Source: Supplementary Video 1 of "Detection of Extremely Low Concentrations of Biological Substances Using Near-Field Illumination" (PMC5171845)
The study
The authors build a wash-free sandwich immunoassay. A target is bound between an antibody on a 25 nm magnetic bead and an antibody on a 500 nm polystyrene bead that scatters light. A magnet under the prism pulls magnetic material towards the chip, into a thin evanescent field; a second magnet at the side can be brought closer to pull laterally.

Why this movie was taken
It is the test with norovirus GII.4 virus-like particles (VLPs) at 10 fg/ml, about 40 VLPs in 100 µl of mixture. No cells are filmed. Greyscale microscope view (5x objective, cooled CCD, 300 ms exposures) of the coated chip surface in liquid. Bright spots are scattered light from polystyrene beads, bound or unbound, or contaminants; magnetic beads alone are not visible. The side field is applied from the top of the screen; "MF" presumably means magnetic field. The file has title cards and overlaid text, and the paper mentions a full-display version (full field about 2.5 × 2.0 mm). Frame interval and playback speed are not stated.

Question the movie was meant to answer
How do the bright spots behave before and during application of the side magnetic field?

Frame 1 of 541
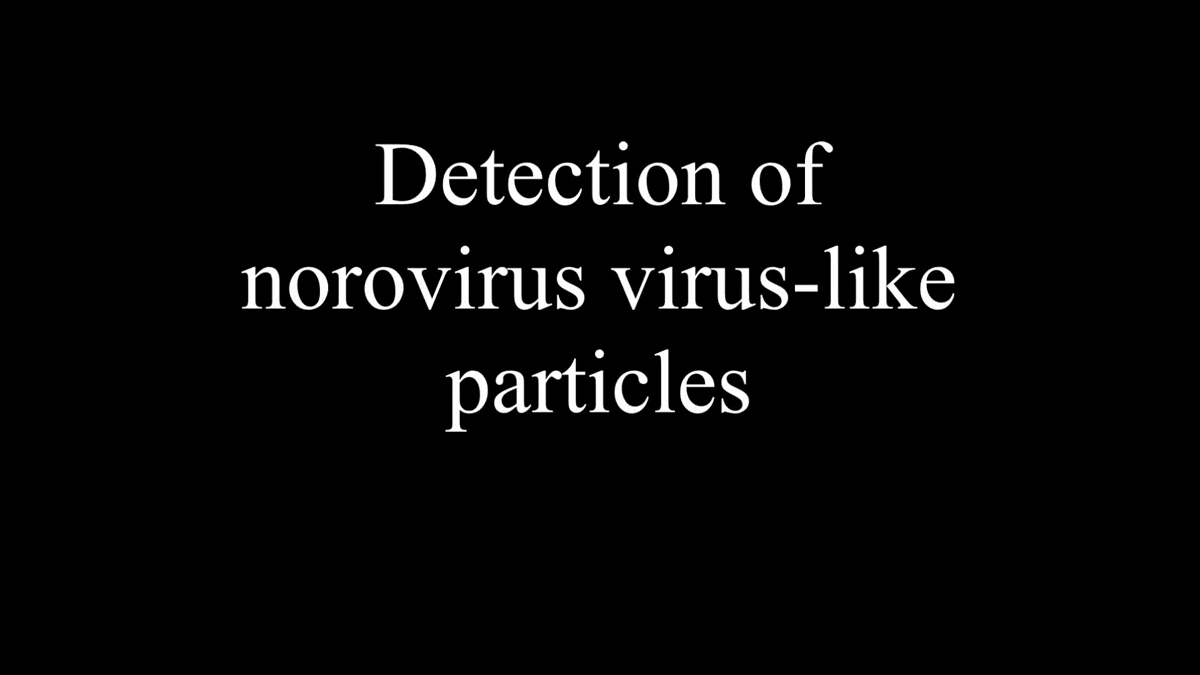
The system is a molecular sandwich built around norovirus virus-like particles, with no cells involved. From other work, a GII.4 VLP is an empty, non-infectious shell roughly 40 nm across, self-assembled from many copies of the capsid protein VP1. Its repeated epitopes let several antibodies bind at once, so one VLP can bridge an antibody-coated 25 nm magnetic bead and an antibody-coated 500 nm polystyrene bead. The magnetic partner lets the complex be pulled down to the chip, where the polystyrene partner scatters the thin evanescent field and marks a VLP too small to stand out by itself.

A bright spot alone does not prove capture, because unbound polystyrene beads and contaminants near the surface scatter too. The experiment therefore probes linkage: under the side field, a VLP-bridged complex should be drawn toward the magnet, while non-magnetic particles should not follow it. Magnetic beads stuck nonspecifically to polystyrene could mimic this, and a complex adhering to the chip could fail to move. With only about 40 VLPs in the whole mixture, true complexes should be rare.

This frame is a title card naming the VLP test, so it shows no particles, and the state of binding or movement cannot yet be judged.

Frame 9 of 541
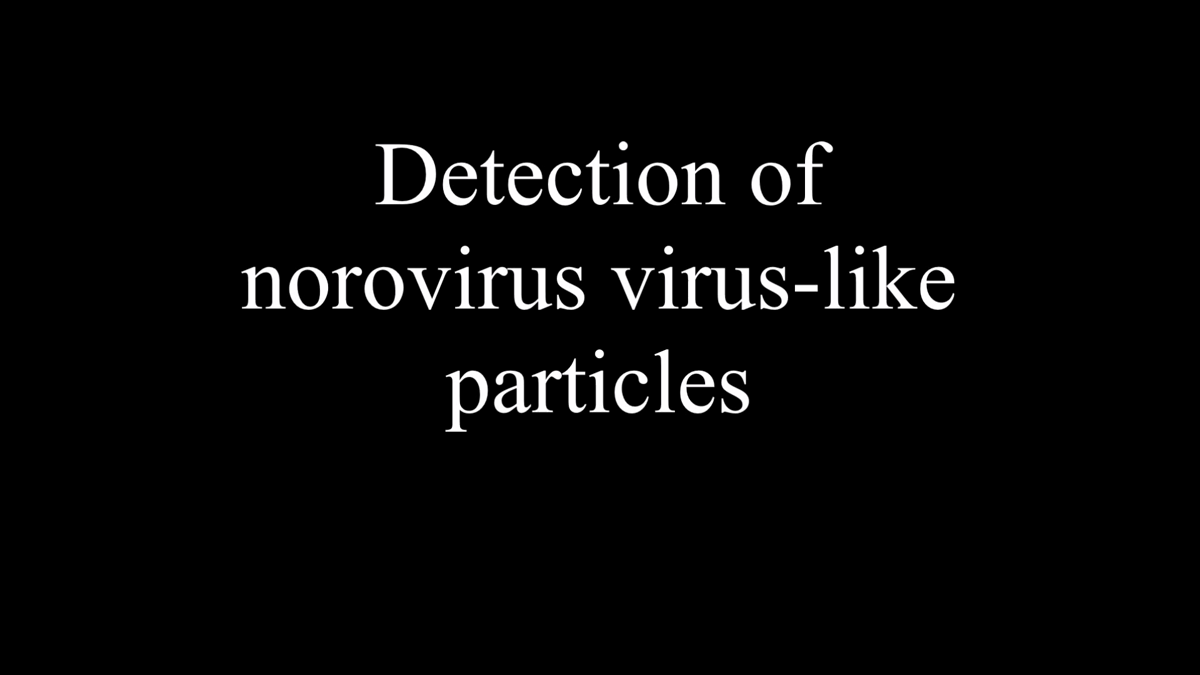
The VLP complexes and free beads are still not in view: the same title card is held over this interval, so no binding, settling or magnetic movement can be read from it. These frames cannot count as a "before field" baseline either, because the dark background is the card and not an empty chip surface. The baseline has to come from the first frames that show the chip, where polystyrene beads sitting in the evanescent field should appear as bright spots. How those spots behave before the side magnet comes close, whether still, jittering or drifting together with the liquid, will decide how convincingly any later movement toward the magnet can be assigned to VLP-bridged complexes.

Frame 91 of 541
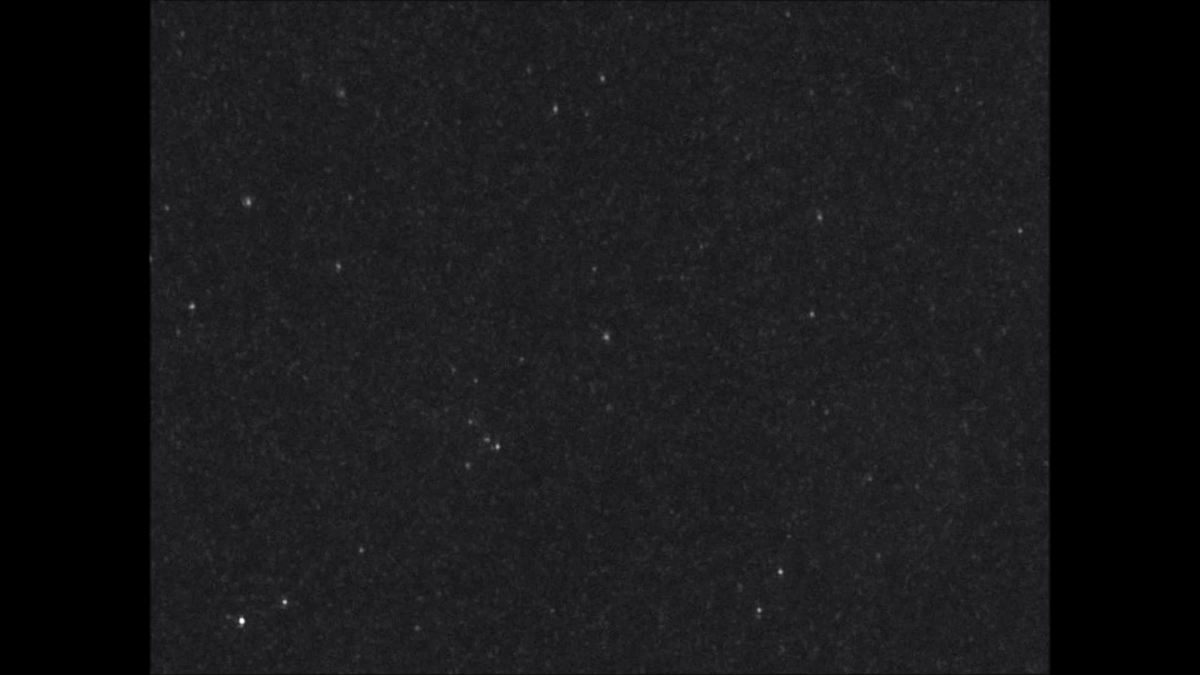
Polystyrene beads, and probably some contaminants, now lie within the evanescent field at the chip surface, where roughly two dozen distinct spots stand out from a faint, grainy background. Because this field fades within a few hundred nanometres of the surface, the unequal brightness could reflect different heights above the chip, small bead clumps or debris, so it cannot identify VLP-bridged complexes. With only about 40 VLPs in the whole 100 µl, many spots are probably unbound scatterers, although the magnet below should enrich genuine complexes here.

The loose group of spots below the centre may be a sticky patch, an aggregate breaking up or chance. Compact spots do not prove adhesion: a free 500 nm bead diffuses only about a micrometre during a 300 ms exposure, too little to blur at this scale. This is the first usable view of the particles, but no label gives the side magnet's state, and one view cannot show motion.

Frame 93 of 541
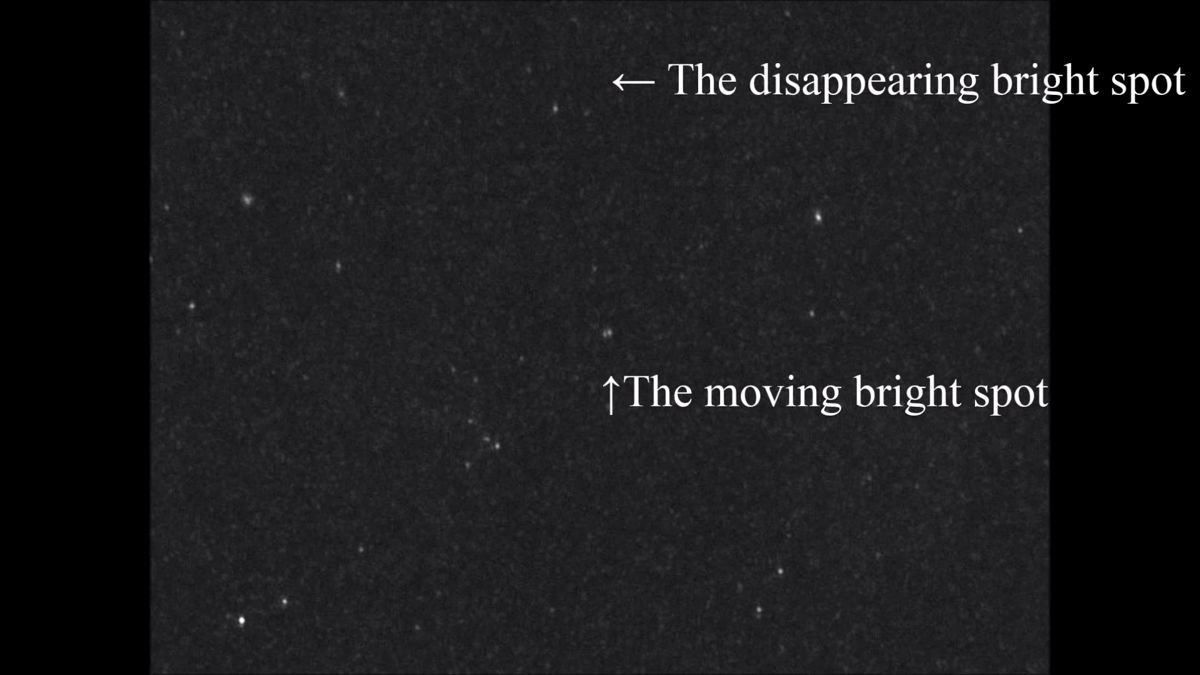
Individual particles now behave differently at the chip surface, which suggests that some are mobile while most are held. The bead labelled as disappearing stood out as a compact spot a moment ago and is now gone, so it probably rose a few hundred nanometres out of the evanescent field; a sudden sideways exit is also possible. Lifting off needs no VLP, since a free bead can drift up by Brownian motion.

The central particle shifts slightly toward the side-magnet edge and looks double, as if a small cluster turned or two beads became resolvable, while most neighbours keep their places. That argues against whole-field drift or liquid flow for this particle. Its shift is only about 2.5 µm, a few times what a free bead typically diffuses in one 300 ms exposure, and the elapsed time is unknown, so diffusion cannot be excluded. Another particle in the upper right half brightens in place, probably by settling closer to the chip or reorienting.

The side magnet's state is still unlabelled, and one small step does not establish magnetic pull or VLP bridging.

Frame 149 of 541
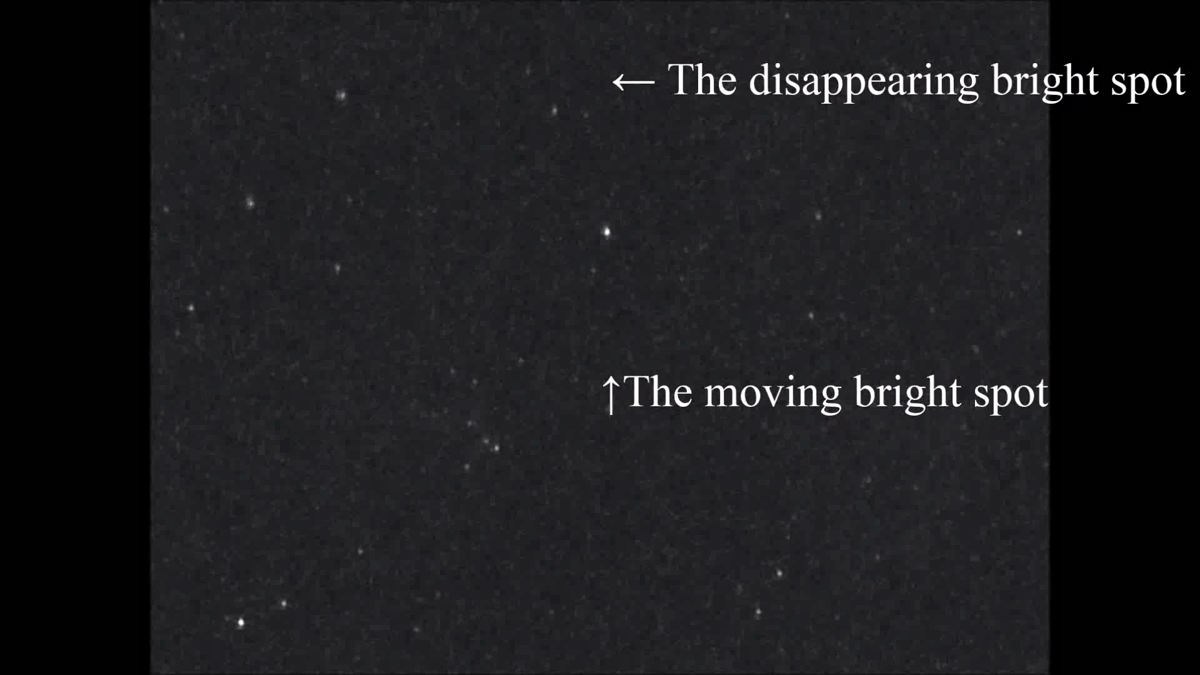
The central particle is now being carried across the chip toward the side-magnet edge, as expected for polystyrene linked to magnetic material. It travels almost straight while its neighbours stay within about 2 µm of their places, arguing against bulk flow. It covers nearly 70 µm, which would take a free 500 nm bead more than half an hour by diffusion, so the earlier doubt about diffusion can be dropped. Its advance is fairly even, as when drag balances the pull, then small in the last step. In that step all the neighbours shift together by about 2 µm away from the magnet, so the chip or view was probably disturbed; brief surface contact or a weaker pull could explain the slowing.

It brightens strongly on the way, then partly dims, so it probably rides at varying heights or rotates, while the magnet below keeps it within the evanescent field. The upper-right particle flickers in place, so its earlier brightening was not lasting settling; it may be loosely tethered. Another bead close to the magnet-side edge brightens in place and fades again, without travelling.

The side field's state remains unlabelled. Magnetic linkage is likely, but a VLP bridge is unproven, since magnetic beads stuck nonspecifically would move the same way.

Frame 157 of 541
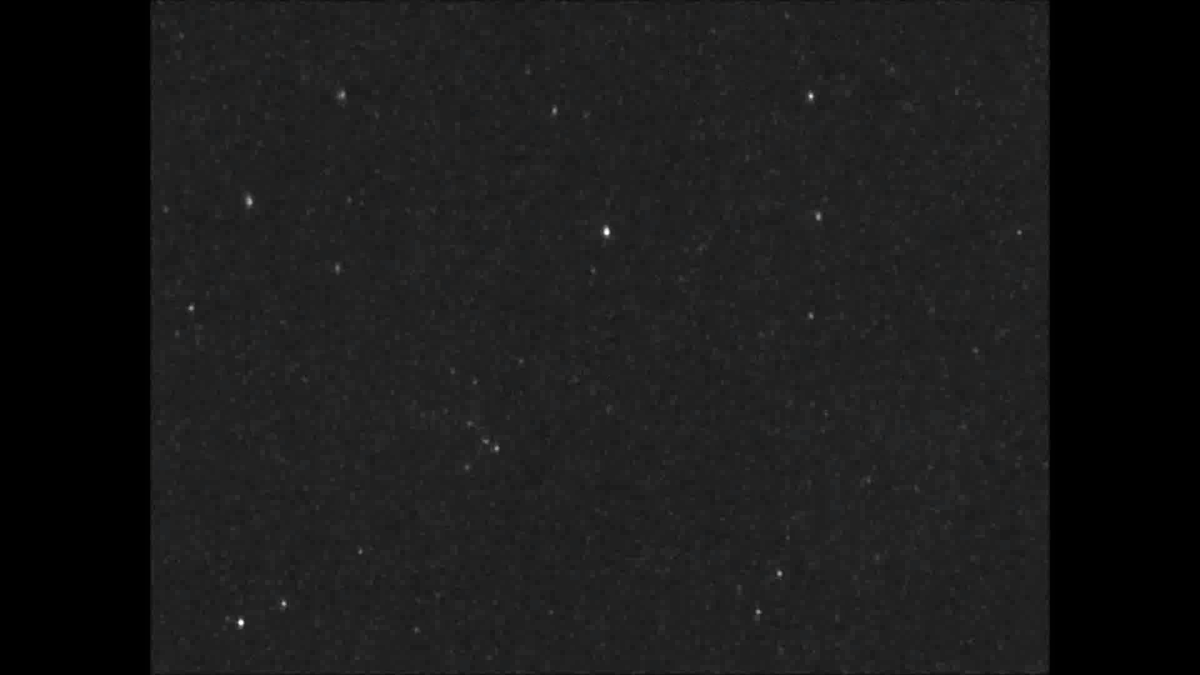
The particle that had been travelling toward the side magnet now stays in place, so its earlier slowing has become a halt, at least over these few frames. It remains bright, so its polystyrene bead is still within the evanescent field and has not been lifted away. The recording is still live, because the upper-left and upper-right particles brighten during this stillness, so the halt is real and not a held image. One possible cause is contact with the chip: nonspecific adhesion or antibody binding can outweigh a weak lateral pull. A withdrawn side magnet would also stop it, because drag ends drift almost at once at this size, and the joint shift of the neighbours just before the stop would fit something being moved. Either way, the stop does not weaken the case for magnetic linkage.

The other particles keep their positions, and the bead labelled as disappearing has not come back, which fits its having left the near-surface layer. A second bright particle in the upper right was at least partly hidden by the label, so its clear view now is not evidence of new binding or settling. Whether the travelling particle resumes its path would help separate temporary sticking from lasting capture.

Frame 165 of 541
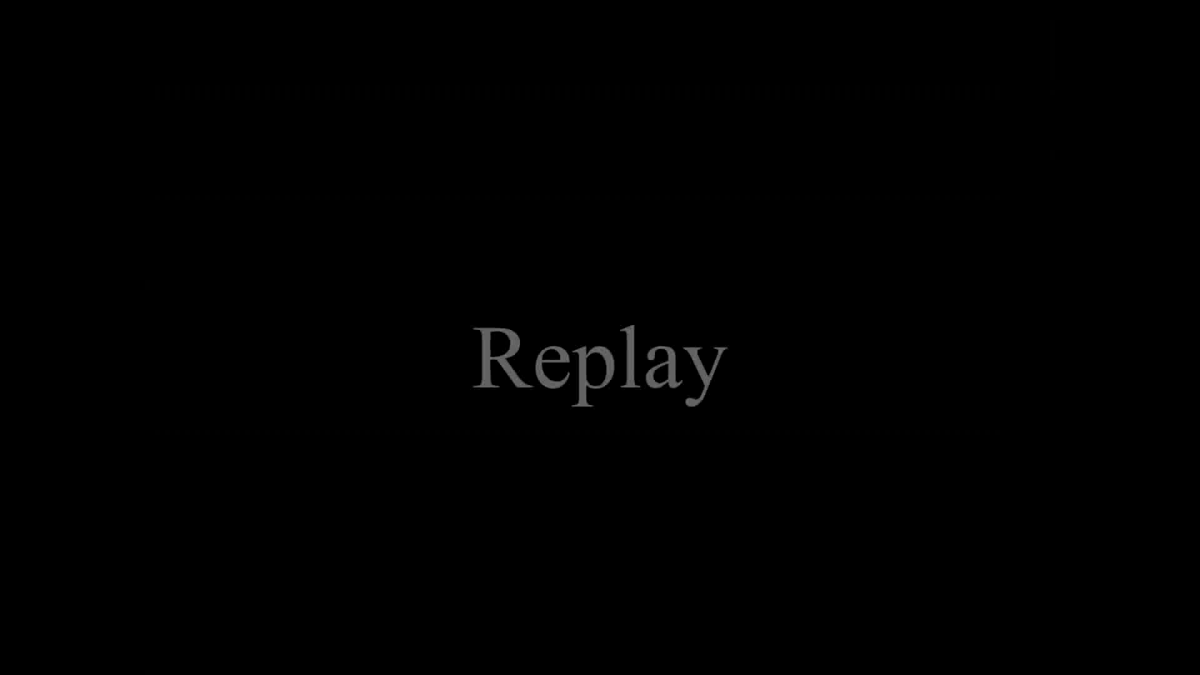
The beads and any VLP complexes are out of view because the recording gives way to a "Replay" card, so their disappearance says nothing about unbinding, lift-off or capture. The travelling particle was last seen bright and stationary while other particles still changed brightness, and it was not seen to move again before the clip ended. Whether it was captured on the chip, only paused, or lost its magnetic pull remains open.

The card implies that the next frames will show the same particles and the same magnetic run again. A repeat of the steady advance toward the side magnet would therefore not be a second, independent test of magnetic linkage. It could still help by showing when the side field is applied relative to the first movement, if that is labelled. It cannot by itself show that a VLP forms the bridge.

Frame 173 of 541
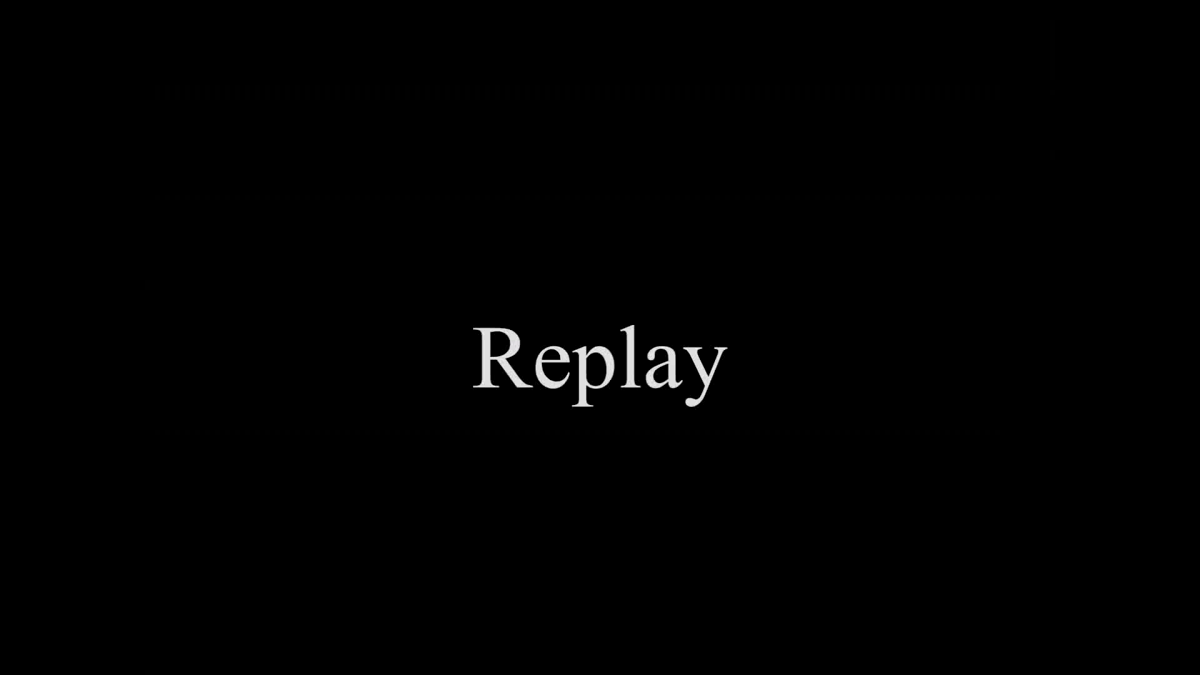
The beads and any VLP complexes remain out of view while the "Replay" card fades in, so this interval adds nothing about binding, adhesion or magnetic pull; the brightening belongs to the lettering, not to scattering at the chip. The case stands where it was: one particle's long, straight advance among stationary neighbours makes a link to magnetic material likely, while the VLP bridge itself and the reason for the final stop remain unproven.

When the particles return, the most useful check is whether the travelling one stays put before the side field is applied and starts only afterwards. Particles that never move should not be counted automatically as VLP-free, because a genuine complex stuck to the chip would also stay still.

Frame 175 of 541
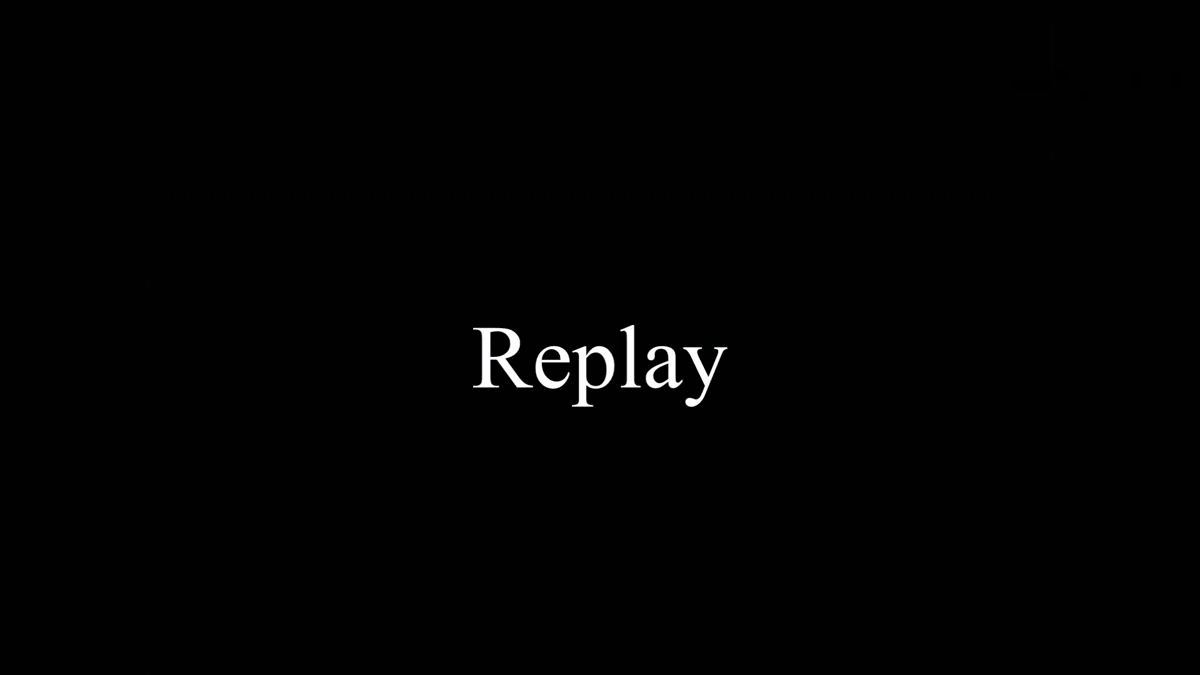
The beads and any VLP complexes are still hidden behind the "Replay" card, which only finishes brightening here, so nothing new can be read about binding, adhesion or magnetic pull. The evidence is unchanged: a link to magnetic material is likely for the one travelling particle, and a VLP bridge is not shown.

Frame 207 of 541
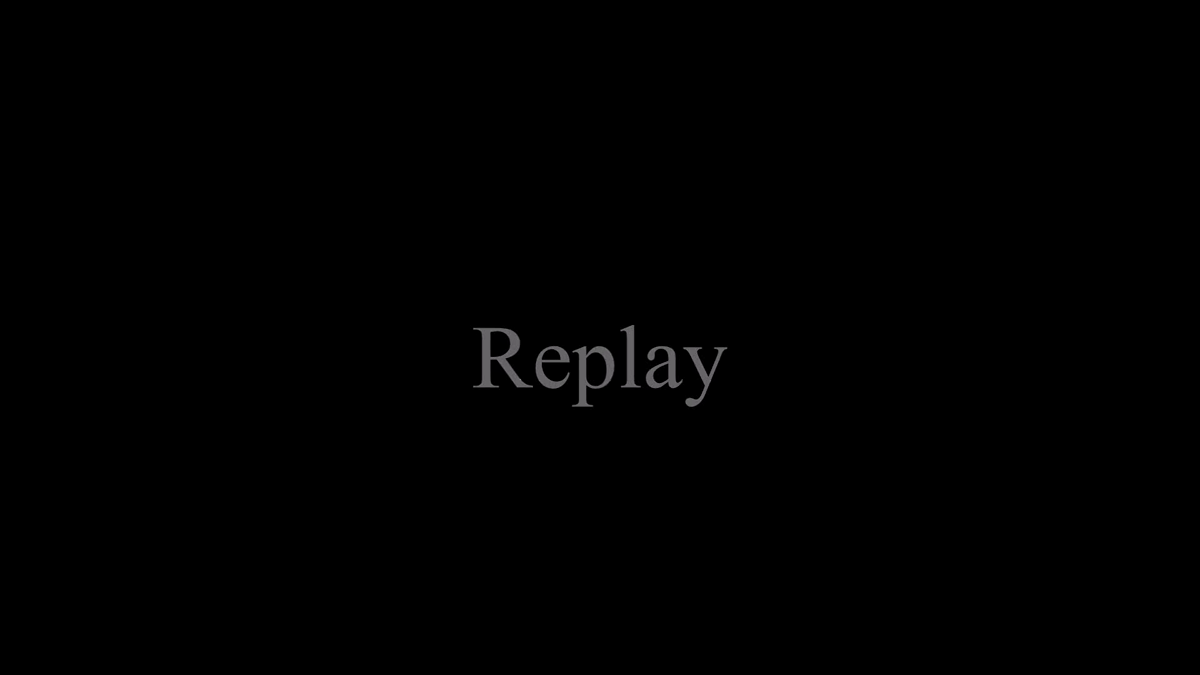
The beads and any VLP complexes are still out of view while the "Replay" card holds and then fades, so this interval carries no information about binding, surface adhesion or magnetic pull. The dimming belongs to the lettering and does not report particles leaving the evanescent field. A link to magnetic material therefore remains likely for the one travelling particle, with the VLP bridge and the cause of its final stop still unproven.

If the chip view returns next, any particles that brighten together as the picture fades in should not be read as settling toward the surface.

